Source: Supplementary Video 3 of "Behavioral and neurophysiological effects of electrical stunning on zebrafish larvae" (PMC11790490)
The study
The authors test electrical stunning as a euthanasia method for 4-day-old zebrafish larvae, examining behavior and, by two-photon calcium imaging, brain activity before, during and after an electric field is applied.

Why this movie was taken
It shows one optical slice in the optic tectum of a larva embedded in agarose, without anesthetic, between two small electrodes. Neurons express nuclear GCaMP6f (HuC:H2B-GCaMP6f; grayscale, brighter when calcium rises). During the movie an AC field (60 Hz sine, 50 V/cm) is applied; the protocol uses 32 s. Shock recordings ran at 2 Hz for 6 min with full-field on/off light flashes (0.1667 Hz); 720 frames would fit this, but only about half are distinct, so the frame interval is unsure. The time of field onset is not given and no clock is printed. Laser power and detector gain were set separately for each recording. A small inset at top right shows a brighter view of tissue; the paper does not explain it. Scale bar 50 µm.

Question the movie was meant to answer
What happens to the calcium signal and to the imaged tissue when the electric field is applied?

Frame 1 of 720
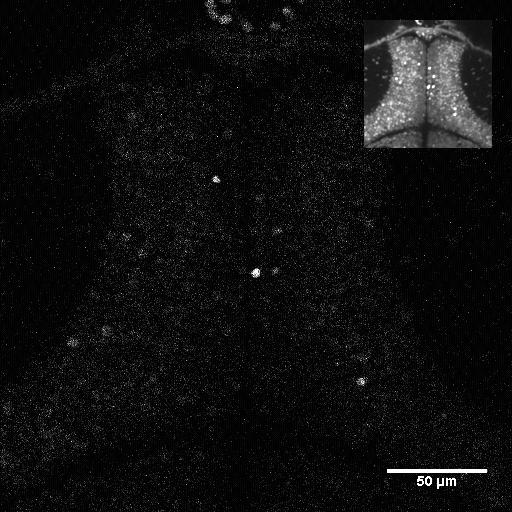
The optic tectum is the larva's main visual centre: axons from the retina end in its lateral neuropil, where they drive tectal neurons whose cell bodies pack into the periventricular layer on each side of the midline. The indicator sits in neuronal nuclei, so this layer appears as two faint speckled bands flaring toward one end, while the neuropil beside them, mostly axons and dendrites, stays dark. The inset shows the same layout more clearly, with what is probably cerebellum beyond the dark arc at the flared end. When a neuron fires, calcium enters through voltage-gated channels and spreads to the nucleus, where GCaMP6f reports it with a lag, blurring individual spikes. Light flashes should engage this circuit; the AC field will test whether imposed current depolarizes neurons en masse, and whether muscle contraction or injury moves the tissue.

For now the tectum looks quiet and intact. Most nuclei are barely above background, and only a few, near the midline and scattered through both lobes, are bright. Those may be firing, but one frame cannot exclude high expression or persistently raised calcium in unhealthy cells. The cluster of labelled nuclei beyond the narrow end is probably pineal or habenular. Nothing here suggests the field is on, though its onset is not marked.

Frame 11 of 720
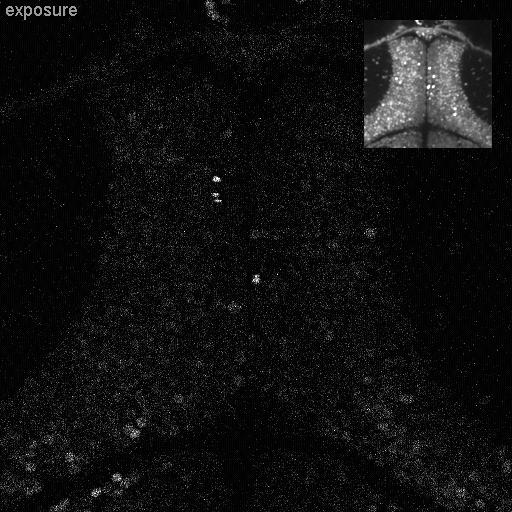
The field is now on: the frame is marked "exposure", and calcium entry probably starts while this very image is being scanned. The rostral half of the tectum keeps its earlier brightness, but from mid-tectum the signal climbs steadily toward the caudal edge, reaching about one and a half times its former level in the caudal tectum and probable cerebellum. If the scan runs from rostral to caudal, this gradient is mostly time rather than place: neurons scanned later have had longer to depolarize and open calcium channels. A true caudal bias, or a tilt bringing other cells into the plane, could contribute; the steady caudal pair on one side nearly vanishes, so some plane shift occurs. The mass response is therefore just beginning.

The brain also moves within the scan. In the rostral tectum a bright nucleus gains two sliced fragments beside it, probably the same or a neighbouring cell crossing the scan lines repeatedly, and the midline nucleus that held steady before looks ragged and sits about 3 µm closer to the cerebellum. Trunk and head muscle contracting under the current is likely, but the field may also drive the body passively. The rostral-most cluster dimmed before exposure, so the field did not start that loss.

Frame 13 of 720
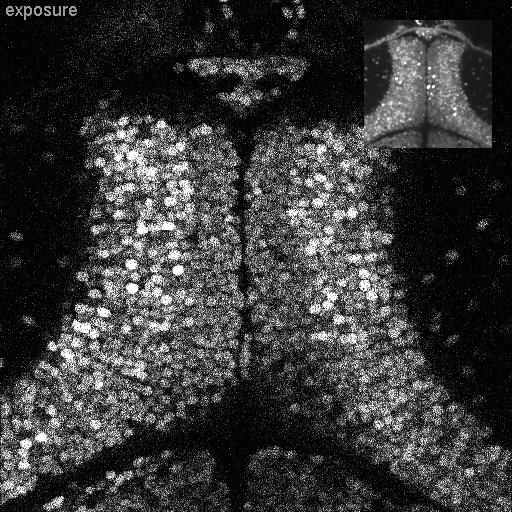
Neurons across the tectum load with calcium together: the response that had just begun at the last note becomes a mass one within about a second if frames are 0.5 s apart, with mean tectal signal above background up roughly tenfold. Hundreds of periventricular nuclei brighten on both sides, along with the cerebellum, the rostral-most cluster and scattered neurons in the neuropil. A triangular midline cluster just rostral to the tectum, not visible before, also appears; it may be pineal or pretectum. Such breadth suggests the current depolarizes neurons en masse and opens voltage-gated calcium channels, probably with synaptic recruitment; direct drive and seizure-like spread cannot be separated here. A light flash alone would hardly recruit all these regions so strongly.

Nuclei toward the neuropil are brightest, while those flanking the midline stay dimmer, at about 70% of the lateral level. In larval tectum new neurons are added from the dorsomedial to caudolateral margin (PMC6477100), so lower excitability is possible, but the medial cells were already about 80% as bright before the field, so lower indicator expression probably explains much of it.

The brain has also moved: the midline cleft is sharper, the rostral tectal border has changed, and a few nuclei are smeared along scan lines. A different plane is therefore partly in view, but that alone is unlikely to brighten every region. Nuclei remain round and packed, with no obvious tearing.

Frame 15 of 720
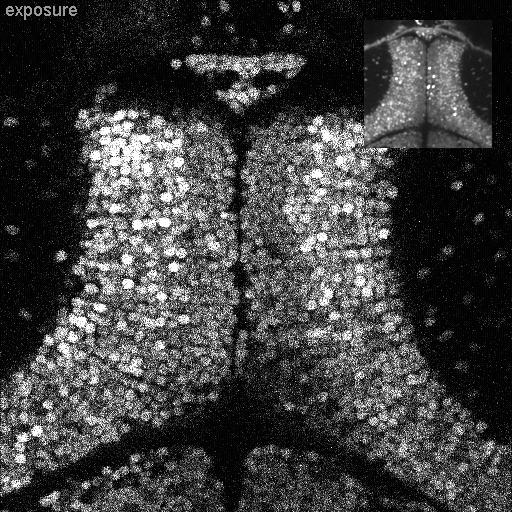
The tectal calcium response is still building under the field, and it is now uneven. Nuclei in the rostrolateral periventricular layer brighten most, packing into a nearly saturated patch in one lobe with a weaker counterpart in the other, while the presumed pineal cluster also fills in. Elsewhere most nuclei hold their level, and those flanking the midline stay dim. This rise over only a frame or two fits continued calcium entry plus the slow filling of nuclei, which lags firing. The rostral bias may reflect stronger local drive, through field geometry or neurite orientation, or recurrent recruitment; the frames cannot decide.

The brain slides about half a nucleus rostrally and sideways, yet several bright nuclei in the middle of the tectum keep their relative positions. This step is therefore largely a rigid shift, probably from muscle pull, although a small change in depth could add to the rostral gain. Nuclei remain discrete, with no visible tearing.

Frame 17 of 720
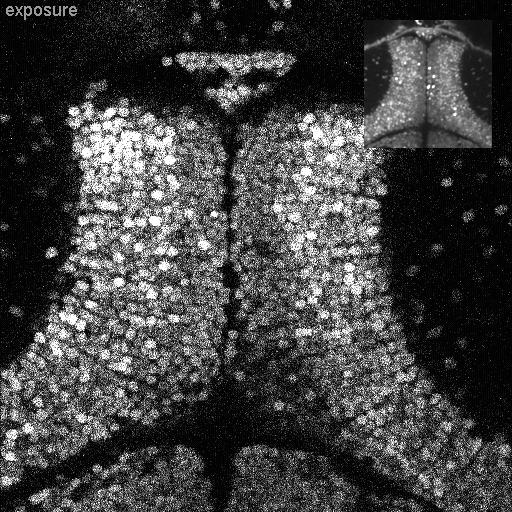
The tectal neurons hold their high calcium load under the field, with little sign of recovery or of a wave spreading between regions. The rostrolateral patch packs slightly closer to saturation in the stronger lobe, while most nuclei beside the midline remain dim. Sustained drive could keep calcium channels open, but slow nuclear clearance would also hold the signal up, so continued firing is not proven.

The brain moves sideways by about one nucleus, and slightly rostrally, in a single step. Tectum, presumed pineal cluster and neuropil neurons travel together, so this is mostly whole-brain displacement, probably from muscle pull or slippage in the agarose. The rostral bias moves with its cells, which ties it to tissue rather than uneven imaging.

A small nucleus beside the cleft brightens while one of a bright neighbouring pair dims; individual activity or a slight depth change could explain both. The midline gap widens locally, probably a plane change too, since the surrounding nuclei stay packed without obvious tearing.

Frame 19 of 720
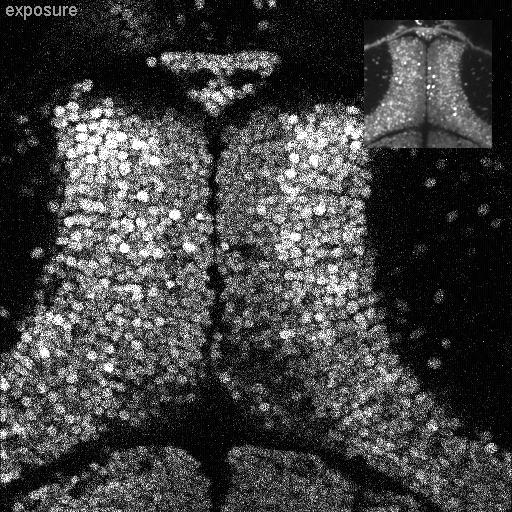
The tectal neurons keep their high calcium load under the field, and the response reaches its peak. The near-saturated rostrolateral patch loosens into separate bright nuclei and loses a few percent, and the caudal part of the same lobe fades somewhat more. The opposite rostrolateral layer holds its level, so the two sides look more alike because one begins to fade rather than because the other gains. The cerebellum is still filling. Neurons beside the midline stay dim. Some cells may already be clearing calcium as channels inactivate or firing weakens, but a slight tilt of the optical plane could also shift the balance.

The brain takes another sideways step, slightly more than one nucleus wide, carrying tectum, presumed pineal cluster and neuropil neurons together. This again suggests muscle pull or slippage in the agarose. After allowing for that shift, some bright mid-tectal nuclei persist, others fade and a few moderate ones brighten. This mix suggests a small depth change, so single-cell changes are not safe evidence of firing. Some nuclei smear along the scan lines, but the tissue shows no obvious tearing.

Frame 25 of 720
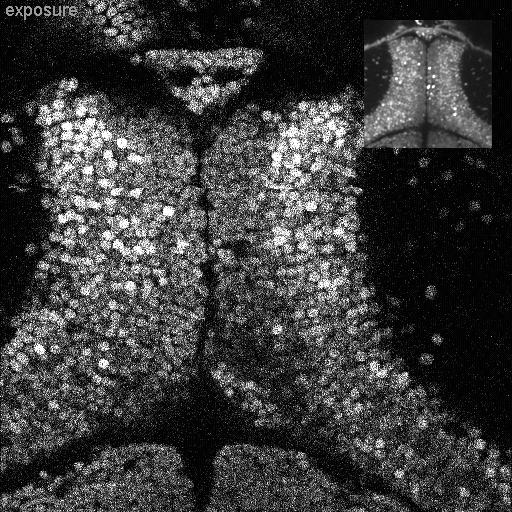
The tectal neurons pass their peak and begin to lose calcium signal while the field is still on, with mean tectal signal down about a tenth. The rostrolateral patch of the formerly stronger lobe continues to break up into separate bright nuclei and the caudal part of that lobe fades most, while the opposite rostrolateral layer loses less, so the two lobes remain more alike. Many neurons are probably clearing calcium as firing or channel opening weakens, though new cells entering the plane could look similar.

The brain barely drifts at first, then jerks sideways within one scan. Rostral tectum and the presumed pineal cluster shift about twice as far as mid-tectal nuclei, and nuclei are sliced along one scan line, so the offset is probably a jump during scanning rather than stretched tissue. An abrupt jerk fits muscle contraction better than slow slippage in the agarose.

A nuclear cluster rostral to the presumed pineal sharpens, possibly habenula or forebrain, and a strip beside the caudal midline emerges over several frames. Recruitment is possible, but a changing tilt or depth could explain both. No tearing is evident.

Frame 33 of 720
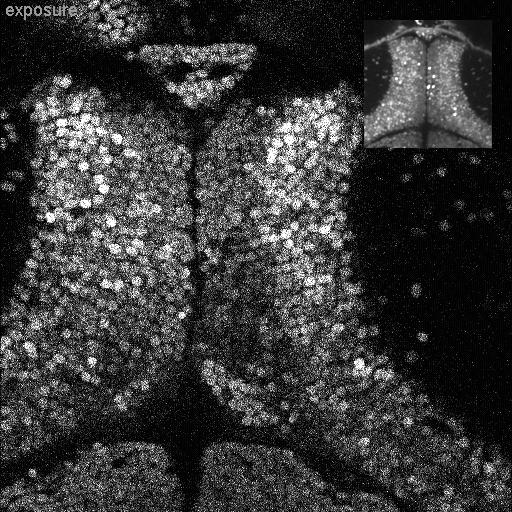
The tectal neurons remain calcium-loaded under the field, but the load keeps slipping, by a further tenth or a little less overall. Nuclei in the formerly stronger rostrolateral patch, the mid and caudal tectum and the cerebellum all fade, while the opposite lobe nearly holds its bright rostral layer. A gradual fall without any travelling front suggests that calcium entry is weakening across most regions at once, with slow nuclear clearance smoothing the loss.

The brain supports last note's scan-jump reading: caudal and mid-tectal nuclei promptly catch up with the rostral shift. After that everything moves rostrally and sideways in small steps, one of them briefly reversing sideways, so waning muscle tension or slippage in the agarose is possible but not a smooth creep.

The strip beside the caudal midline fills out and a fainter counterpart appears in the other lobe, while the tissue between strip and lateral layer darkens and a bright nucleus there disappears. This paired pattern suggests a deeper or shallower plane more than recruitment. One nucleus beside the cleft brightens and another nearby dims, possibly for the same reason. No tearing is visible.

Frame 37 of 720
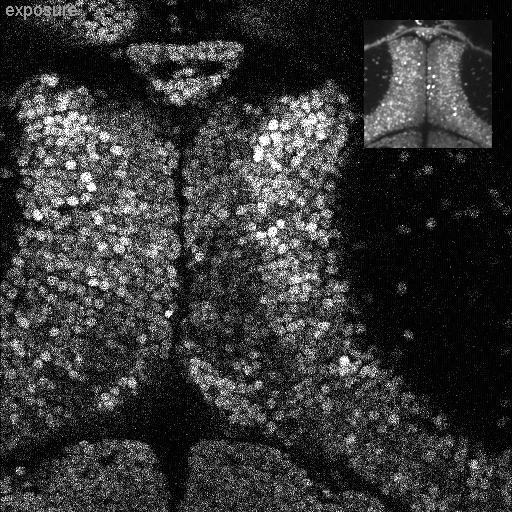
The tectal neurons stay well loaded with calcium and show no new wave, but the gradual loss under the field goes on, by a few percent in most regions. In the formerly stronger lobe, a chain of rostral nuclei keeps its arrangement and stands out, while several mid-tectal and caudal neighbours fade. In the opposite lobe, a small rostral group on the medial edge of the lateral layer stands out more, while the middle of that layer softens slightly. Sustained drive with uneven nuclear clearance would fit, but the plane is still changing: the second caudal strip becomes clearer, the tissue between it and the lateral layer darkens, and the gaps within the presumed pineal cluster change shape.

The brain moves sideways in two successive steps, first about half a nucleus and then most of one, some 6-7 µm in all. Tectum, presumed pineal cluster, cerebellum and neuropil neurons move almost equally, so this is rigid displacement rather than stretching. The renewed steps weaken the idea that muscle tension was simply waning; intermittent contraction, or stick-slip release in the agarose, is more likely. No tearing is visible.

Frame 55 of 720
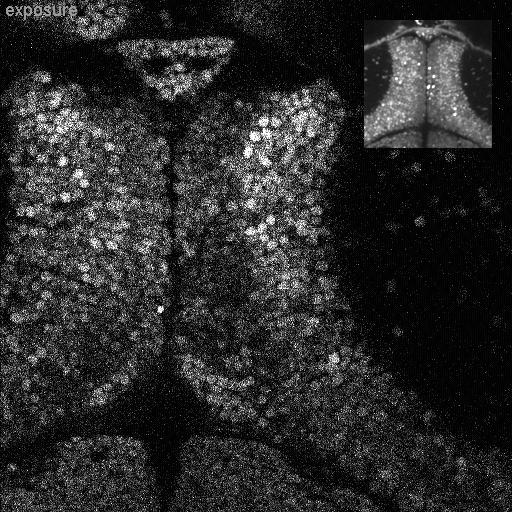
The tectal neurons continue to lose their calcium load while still under the field, and the loss is now obvious: mean signal falls by almost a quarter over this interval, at a nearly steady rate. Most periventricular nuclei fade in both lobes, along with scattered neuropil neurons and, to a similar degree, the cerebellum. The rostral chain and the mid-tectal cluster opposite keep their arrangement as they dim, so a new plane alone explains this poorly. Firing has probably weakened enough for pumps to outpace calcium entry, through channel inactivation, depolarization block or synaptic fatigue. Slight defocus (nuclear edges soften) or bleaching could contribute. One nucleus beside the cleft stays bright, so the loss is not uniform.

The brain jerks back and forth sideways, bending the midline within one scan and smearing a bright pair, before settling about one nucleus away, slightly rostral. The reversals favour intermittent muscle contraction, or the field itself pushing the body, over one-way slippage in the agarose. The midline soon straightens and the tissue shows no tearing, so that bend was scan distortion.

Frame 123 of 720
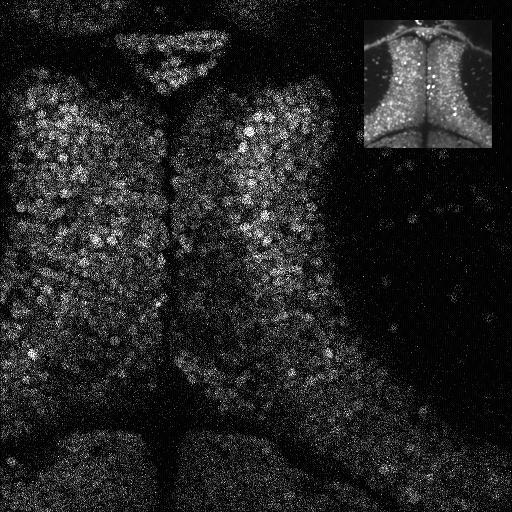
The tectal neurons stop losing calcium signal when the field ends, and hold an intermediate load instead of returning to rest. The signal keeps sinking until the "exposure" label disappears, just after frame 73, at about half its peak; then the decline abruptly flattens and most regions stay nearly level for some 40 frames before easing slightly downward. The label spans about 64 frames, which matches the 32 s protocol at 2 Hz. The break suggests that the fall was tied to the field itself, through channel inactivation, depolarization block or field-driven movement out of the plane, and it argues against steady bleaching as the main cause. Because nuclear GCaMP6f usually clears within seconds of firing, the lingering plateau points to continued activity or to overloaded pumps and calcium stores.

The brain jerks sideways by up to about 7 µm until the last second of exposure, bending the midline again within a scan, and then becomes still within about 2 s of the label ending. The motion therefore depends on the current, whether through muscle contraction or passive drive. Afterwards it creeps only about 1 µm rostrally and sideways.

The rostral chain keeps its arrangement. The caudal strips fade, gaps in the presumed pineal fill and the habenular or forebrain cluster blurs, so slow plane drift continues. The bright cleft nucleus dims by about a quarter but persists, and a caudal lateral one stands out. No rebound discharge or tearing is evident.

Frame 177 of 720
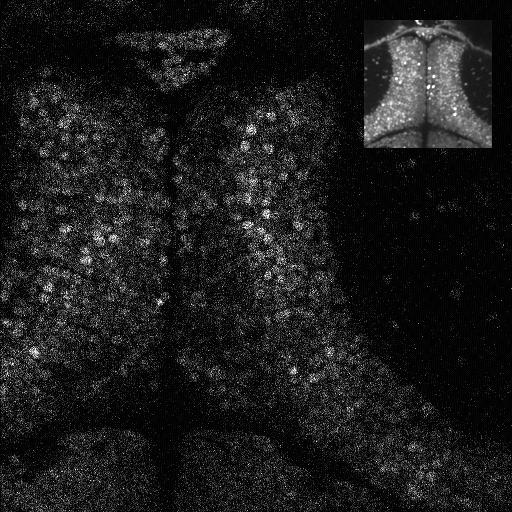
The tectal neurons leave their plateau and unload calcium at an increasing rate, losing about a quarter of their mean signal, with no rebound or renewed mass discharge. The fall has a regional order: the rostrolateral layers of both lobes lose some 40%, whereas the caudal tectum and cerebellum lose much less, so the rostral regions that loaded most strongly empty first. The presumed pineal and rostral cluster fade too. Because the brain drifts by only a fraction of a nucleus and most nuclei keep their arrangement, calcium loss is a better explanation than a change of plane, though the fading caudal strips and reopening pineal gaps leave some role for depth drift. An accelerating fall is also not what steady bleaching would give; pumps recovering, or residual firing failing, could produce it.

A minority holds on: the mid-tectal group in one lobe, a chain of rostral nuclei opposite, and the caudal lateral nucleus seen last time stand out as neighbours darken. These cells may still be firing, clear calcium poorly, or simply express more indicator. Steady dimming could mean recovery toward rest or suppressed activity; calcium alone cannot yet distinguish them. The muscles appear quiet, and no tearing is evident.

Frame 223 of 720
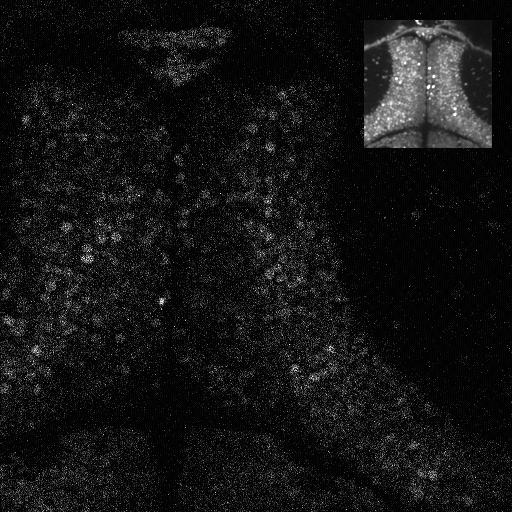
The tectal neurons lose signal at their fastest rate since the field ended, about two fifths in this interval, and activity is probably falling toward a quiet state, with no rebound or new discharge. The periventricular background sinks in both lobes, the rostral chain loses much of its brightness, and the presumed pineal and cerebellum dim as well. Many nuclei stay in place as they fade, which fits pumps clearing calcium with little fresh entry. Slow defocus could add to the fall, but steady bleaching alone would not speed it up.

The decline remains uneven, with rostral tectum fading ahead of caudal tectum and cerebellum. The mid-tectal group dims but remains recognizable, while a small, compact nucleus beside the cleft stays bright. Persistent firing, high expression or an injured cell unable to clear calcium could explain it. A few caudal lateral nuclei stand out, partly because their region fades last; the presumed pineal also changes shape and shifts slightly while mid-tectum barely moves, so slow tilt or depth drift may contribute.

No jerks or tearing are evident. Dimming cannot distinguish recovery from suppression; a restored flash response would be more informative, but none is discernible here.

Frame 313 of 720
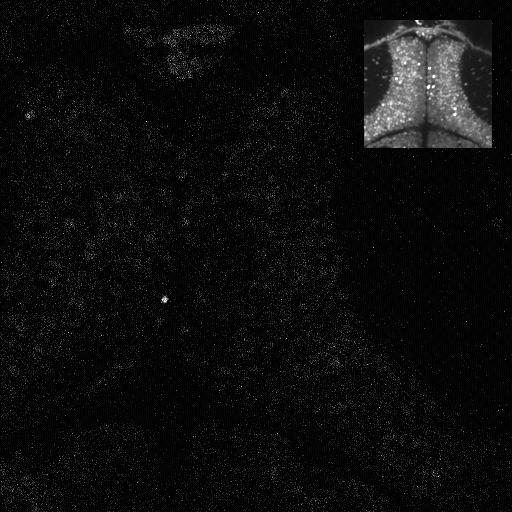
The tectal neurons have now lost all of the calcium load raised by the field and end slightly dimmer than the quiet tectum at the start, crossing that level late in the interval at about frame 290. The fall continues smoothly, then slows as the signal nears background, and the caudal tectum and cerebellum catch up with the rostral regions that faded first. The mid-tectal group and rostral chain, among the last holdouts, fade largely in place. Pumps have probably cleared calcium with little new firing to replace it.

The small nucleus beside the cleft stays bright throughout, which argues against a general loss of laser power or detection. Its compact size fits a condensed, unhealthy nucleus with trapped calcium, but high expression is also possible. A rostrolateral nucleus also persists, more weakly.

The presumed pineal keeps more signal than the tectum but changes shape, and a faint line appears near one lobe's caudal edge, so slow depth drift contributes to the loss. Muscles seem quiet, with no jerk, rebound or tearing. Without a discernible flash response, rest and suppression remain indistinguishable.

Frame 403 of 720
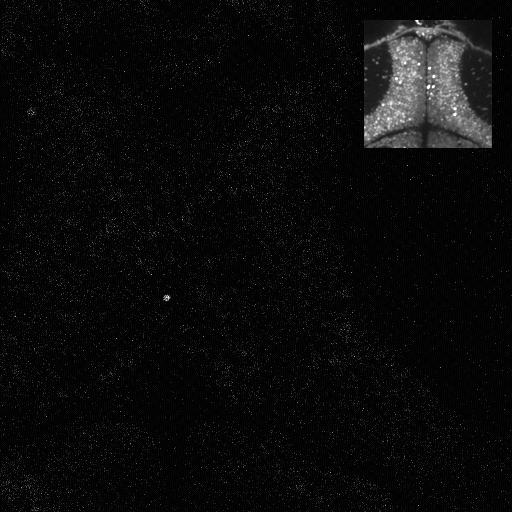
The tectal neurons sink further below their starting level, losing over two fifths of the remaining signal: the periventricular background thins in both lobes and the cerebellum until individual nuclei are hard to find in single frames. Calcium is probably low with almost no firing, but pump clearance alone need not take the signal this far below rest. Suppressed spontaneous activity, bleaching, depth drift or acidification, which dims GCaMP, could each contribute. The faint mosaic of nuclei keeps its arrangement, so a large change of plane is unlikely.

The presumed pineal goes faster than the tectum, fading almost to nothing within roughly the first half of the interval. Its shape was already changing, so depth drift is possible, but a faint outline remains in place, which makes a late loss of its own calcium or indicator signal at least as likely. The faint caudal line fades too.

The compact nucleus beside the cleft remains bright, dimming only by about a tenth, and the rostrolateral one persists more weakly after losing about a third; both creep less than a nucleus rostrally and sideways. That bright nucleus still argues against failed detection. No twitch, rebound, tearing or discernible flash response appears.

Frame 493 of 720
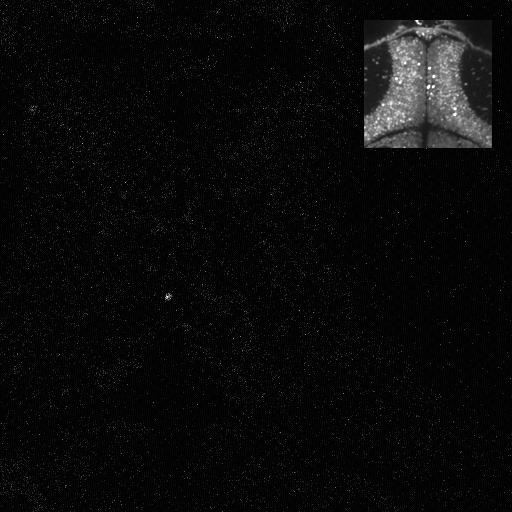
The tectal neurons stay in their very low-signal state, and no population activity returns over this interval. The periventricular background gives up about a quarter of what remained, in both lobes and in the cerebellum, with no discernible flash response. The fall is flattening, as expected when little calcium is left to clear. Continuing loss this long after the field fits suppressed activity or acidification, but bleaching and slow defocus could do the same. One faint nucleus just caudal to the compact cell brightens slightly against this trend, which slow drift or a local calcium rise could explain.

The compact nucleus beside the cleft still stands out but dims by almost a third, and so does the weaker rostrolateral one. Because both survivors dim in step with the tissue, a shared cause such as defocus or bleaching becomes somewhat more plausible, although complete detection failure remains excluded. Both creep by less than half a nucleus, which suggests slow settling or mild deformation rather than muscle contraction. No twitch is evident, and the faint mosaic of nuclei keeps its arrangement, so no gross tearing is apparent.

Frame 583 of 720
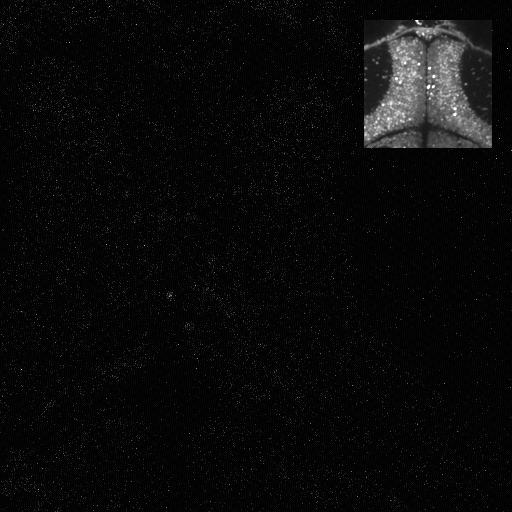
The tectal neurons stay near their signal floor, and the main change is that the last bright cell beside the cleft fades too. Its compact nucleus dims steadily rather than in a step, losing about half its brightness, while the rostrolateral nucleus, already faint, loses only a little. The surrounding periventricular haze barely changes. Such unequal fading makes a single global cause, such as bleaching or failing detection, less convincing for the compact cell. It also creeps sideways by a fraction of its width, so slow depth drift could explain its fading. Otherwise the cell may be clearing its calcium at last, or, if it is dying, acidifying or leaking indicator.

A fainter nucleus just caudal to it remains intermittently discernible, and the tissue beside the caudal midline of one lobe brightens very slightly while the rest declines. Slow drift bringing other nuclei into the plane is the simplest reading, since the rise is gradual; a late local calcium rise cannot be excluded. No synchronous firing, discernible flash response or twitch appears. Suppression remains possible, but the dim signal cannot establish brain death.

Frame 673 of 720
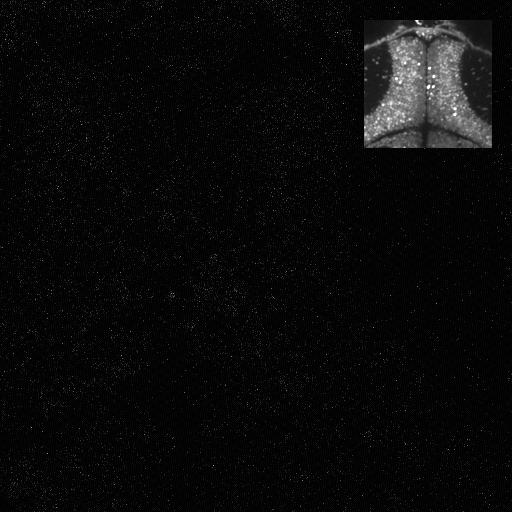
The tectal neurons stay at their signal floor, with no sign of recovery, renewed discharge or twitch. The compact nucleus beside the cleft remains just discernible in single frames, flickering with the noise, but beneath that flicker it loses a further two fifths or so, so its fading slows without having stopped or ended in a sudden loss. The rostrolateral nucleus and the fainter nucleus caudal to the compact cell weaken as well, while the haze around them scarcely changes. The compact cell creeps by only a fraction of its width, consistent with slow settling, and slow defocus or bleaching could account for these losses as readily as falling calcium or leaking indicator. The few nuclei beside the caudal midline of one lobe keep their slight gain, without any flicker that would suggest firing.

The neurons are probably silent or nearly so, but this plateau cannot prove it: with resting fluorescence so close to the noise, modest firing would go unseen. The lack of a flash response says little about vision, because none was clearly identified before the field either. Lasting suppression fits, but reversible silence and death remain indistinguishable.

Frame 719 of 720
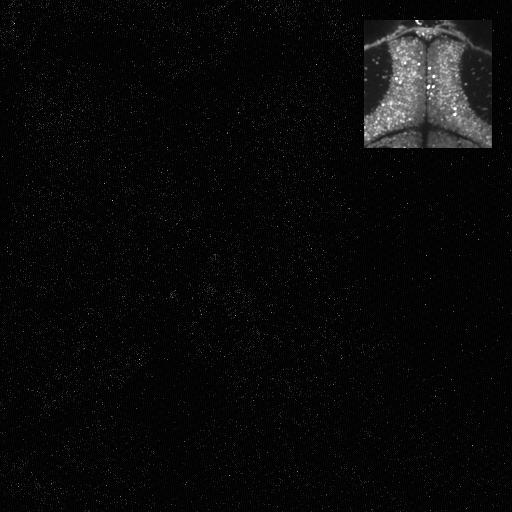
The tectal neurons end the movie as the last note left them, at their signal floor, with no recovery, new discharge or twitch. The compact nucleus beside the cleft stays in place and remains just discernible to the end, losing only about a tenth more, so its fading has nearly levelled off. The faint haze of periventricular nuclei around it shows no lasting change, and residual indicator is therefore still being detected, if barely.

Across the whole movie, the field evokes a broad calcium load together with jerky brain movement that stops when the field does. The signal falls to about half its peak during exposure, pauses on a plateau afterwards, and then sinks to roughly a quarter of the starting level without visible rebound. The load fits mass depolarization, and the later silence fits lasting suppression, but bleaching, defocus or acidification could contribute to the final darkness. No tearing is apparent, although fine damage would be hard to see in tissue this dim. Whether these neurons are dead or only silenced would need longer observation or an independent viability test.

